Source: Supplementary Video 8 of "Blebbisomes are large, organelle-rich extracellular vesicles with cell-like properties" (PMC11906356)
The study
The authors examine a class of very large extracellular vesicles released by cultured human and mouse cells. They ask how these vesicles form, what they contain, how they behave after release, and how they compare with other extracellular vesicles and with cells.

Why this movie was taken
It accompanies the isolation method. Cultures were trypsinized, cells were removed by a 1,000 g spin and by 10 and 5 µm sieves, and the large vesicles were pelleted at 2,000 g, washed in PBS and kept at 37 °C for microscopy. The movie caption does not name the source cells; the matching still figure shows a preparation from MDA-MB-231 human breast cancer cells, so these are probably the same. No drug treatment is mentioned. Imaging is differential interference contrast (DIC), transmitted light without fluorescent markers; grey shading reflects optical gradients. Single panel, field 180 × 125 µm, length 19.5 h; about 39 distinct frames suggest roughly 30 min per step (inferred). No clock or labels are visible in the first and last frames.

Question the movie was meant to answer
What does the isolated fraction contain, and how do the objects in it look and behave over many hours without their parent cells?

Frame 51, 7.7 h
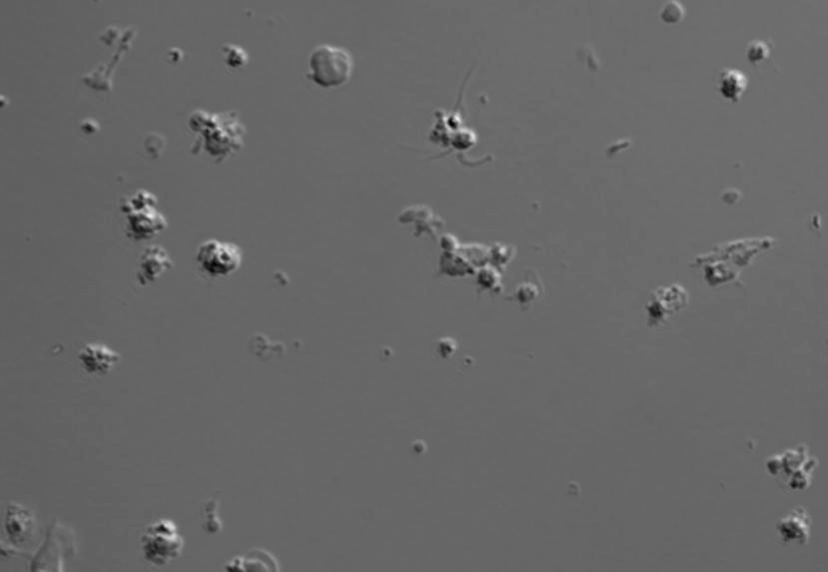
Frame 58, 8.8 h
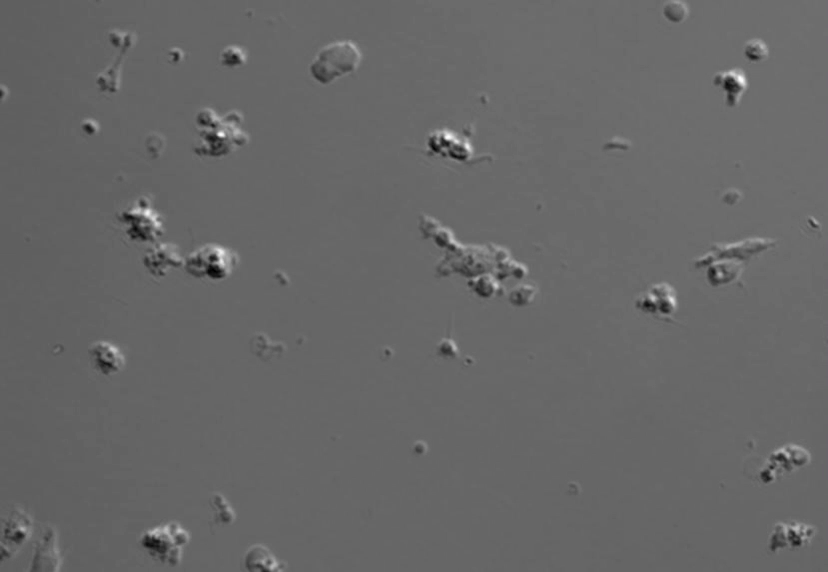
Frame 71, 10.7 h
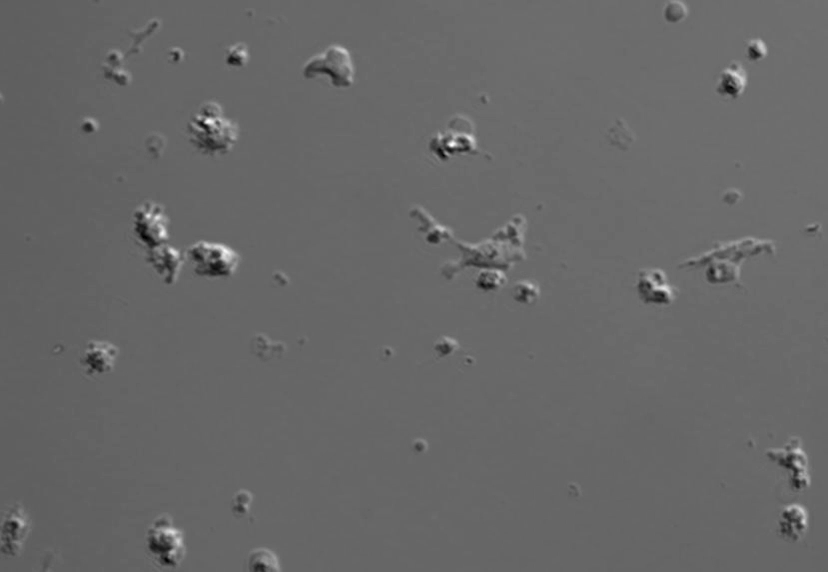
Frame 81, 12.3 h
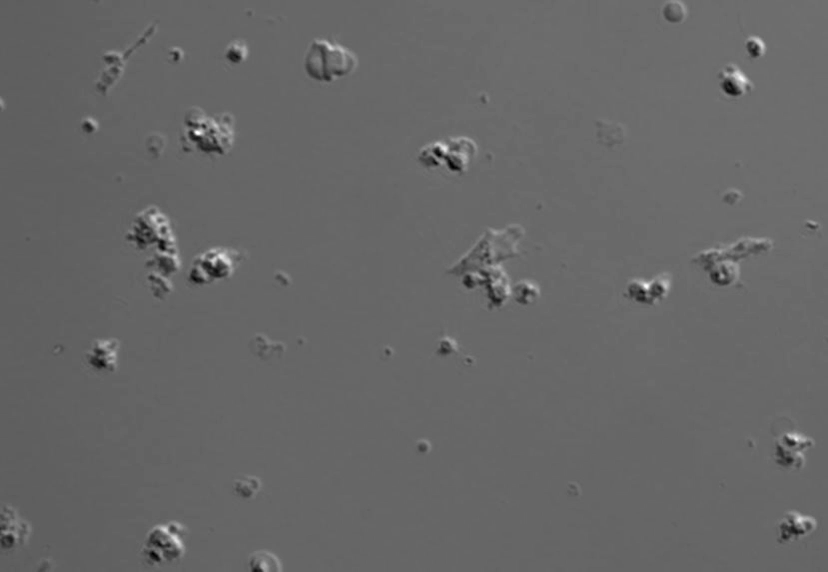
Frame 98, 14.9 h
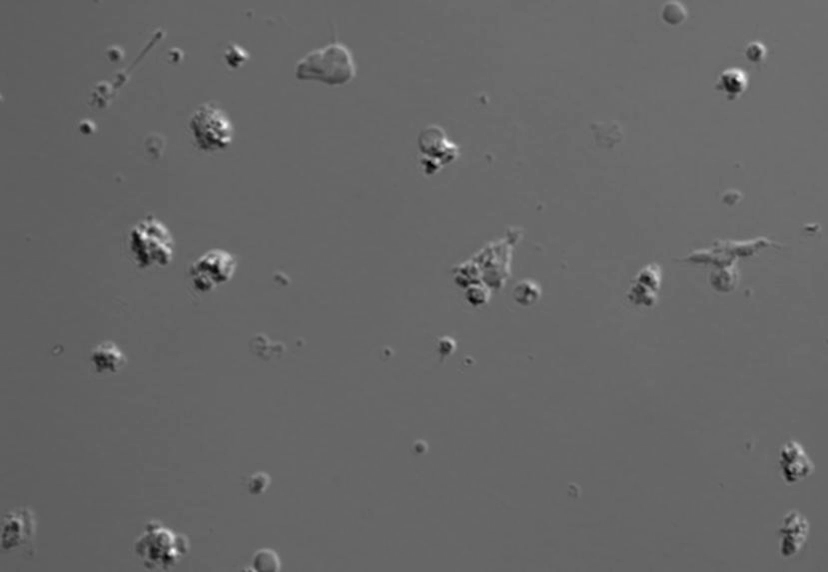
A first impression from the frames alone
A very small vesicle rests, travels for several hours, then rests again. Seen: it hardly moves until about 8 h, shifts steadily by roughly 12 µm until about 14 h while repeatedly elongating or splitting into a chain and re-gathering, then stays near its new place to the end. Inert particles stay put, so stage drift is excluded. Inference: cycles of stretching and re-gathering may act as inchworm or bleb-driven crawling in a fragment far smaller than a cell. Established: anucleate cytoplasts and keratocyte fragments can crawl, but those are larger or lamellar. The on-off episode is the unusual part, although a tethered body tugged by flow could also shift.

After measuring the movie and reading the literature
A tiny cell fragment relocates, then mostly jitters
In a preparation of vesicles separated from their cells, one of 14 small bodies, about 5-6 µm wide, lingered for seven hours, shifted about 13 µm over the next six to seven hours and then mostly jittered; the paper already calls such vesicles motile, and this movie cannot show how it moved or whether it truly switched between rest and travel.

The cause of this movement cannot be tested in Video 8: there are no actin, adhesion or nuclear labels, no inhibitors, and only 39 distinct images half an hour apart. What can be tested is whether one small vesicle relocates, and it does.

Near the lower left lies a body about 5-6 µm across including its DIC halo, followed through all 39 images. For 7 h it wanders with 1.7 µm net displacement. Between 7.2 and 13.8 h it shifts 13.5 µm with directionality 0.64, then 3.6 µm net to the end. Stationary specks and a loose sphere do not follow, so stage drift and general flow are poor explanations; a local unseen tether is not excluded. It is 1 of 14 small bodies to travel more than 4 µm net.

The rest-run-rest description is weaker. Late steps are nearly as long as run steps, 1.50 against 1.63 µm, step directions show almost no short-lag correlation, and slow creep continues. A fixed-window shuffle gives p = 0.013, which does not survive choosing one track among 14. A freer scan gives 0.48. Simulated walks match the flat-ramp-flat shape in 0-6% of cases. A true switch is possible, not shown.

The inchworm idea failed the only test available. The vesicle is longer during the run, but within it neither length nor axis predicts displacement. Coarse sampling leaves the mechanism untested. The vesicle touches its larger neighbour at 6.8 h and leaves within 24 degrees of directly away, but an earlier touch at 1.5 h had no such sequel.

The episode recurs in 0 of 4 other movies. One of 4 shows a larger vesicle with net travel of 16.6 µm while stretching, with low directionality (0.17), no stretch-displacement correlation and a failed drift control.

The source paper, in the passages opened, already says blebbisomes are motile independently of cells. Its matching still, Extended Data Fig. 4a, shows no motion, and Fig. 1 plots none. Stationary and moving states with transitions are known in anucleate keratocyte fragments. What remains new is one quantified, uneven track at the small end of the size range: a modest new case of known behaviour. Imaging many vesicles each minute, with and without myosin inhibition, would decide.

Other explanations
1. Random motility with a chance run, no change of state (about 0.45; overlaps with active movement). For: post hoc choice of 1 vesicle among 14, similar step size in run and late phase, near-zero step autocorrelation, scan p = 0.48. Against: window p = 0.013 before correction, simulations 0-6%.

2. Trigger by parting from the larger neighbour (about 0.15). For: touch at 6.8 h just before the ramp, run 24 degrees from directly away. Against: 1 of 2 touches was followed by a run; the 1.5 h touch was not, and gaps of 2.4-5.4 µm were already usual before it.

3. Passive sliding, unseen tether or very local flow (about 0.25). For: other small bodies stay put, single-frame visitors pass, thin fibres may be invisible. Against: loose sphere and specks do not follow; movement is spread over hours.

4. Stage drift, identity swap or splice (below 0.05): specks and frame-to-frame continuity argue against.

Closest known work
Nearest: PMC11906356 (source, passages opened). Same vesicles and a general claim of cell-independent motility. Left as new: only one quantified track of a small vesicle, with uneven progress.

PMC12540046 (commentary, passages opened): repeats motility, suggests blebbing and environment as drivers; no tracks in passages read.

PMC5206284 (passages opened): keratocyte fragments lacking a cell body are stationary or moving, with spontaneous or induced transitions. Same on/off idea; flat lamellipodial fragments, different cells.

PMC4552846 (abstract only): anucleate fragments of Dictyostelium and leukocytes bleb; travel not stated. PMC7666582 (abstract only) and PMC8907878 (abstract only): anucleate platelets migrate.

Microplasts, cytokineplasts and tumour cytoplasts are recalled leads; searches did not return the original papers, so absence from print cannot be claimed.

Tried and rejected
Stage drift and bulk flow: rejected with specks and a loose sphere. Inchworm stepping: no within-run link to length, aspect ratio or axis, but undersampled. Distinct run state: mixed, p = 0.013 uncorrected and 0.48. Constant contact before departure: first mask was an artefact, corrected mask disagreed. Automatic tracking failed at 1.5 and 6.8 h; the replacement uses hand-guided positions, hence is partly manual. Two inert-particle templates in a check failed (minimum match 0.25 and 0.43) and were not used for drift. Video 5: stretch-displacement correlation absent (rho -0.10, p = 0.39); speck template jumped up to 17 px. First Video 5 script ran out of memory.

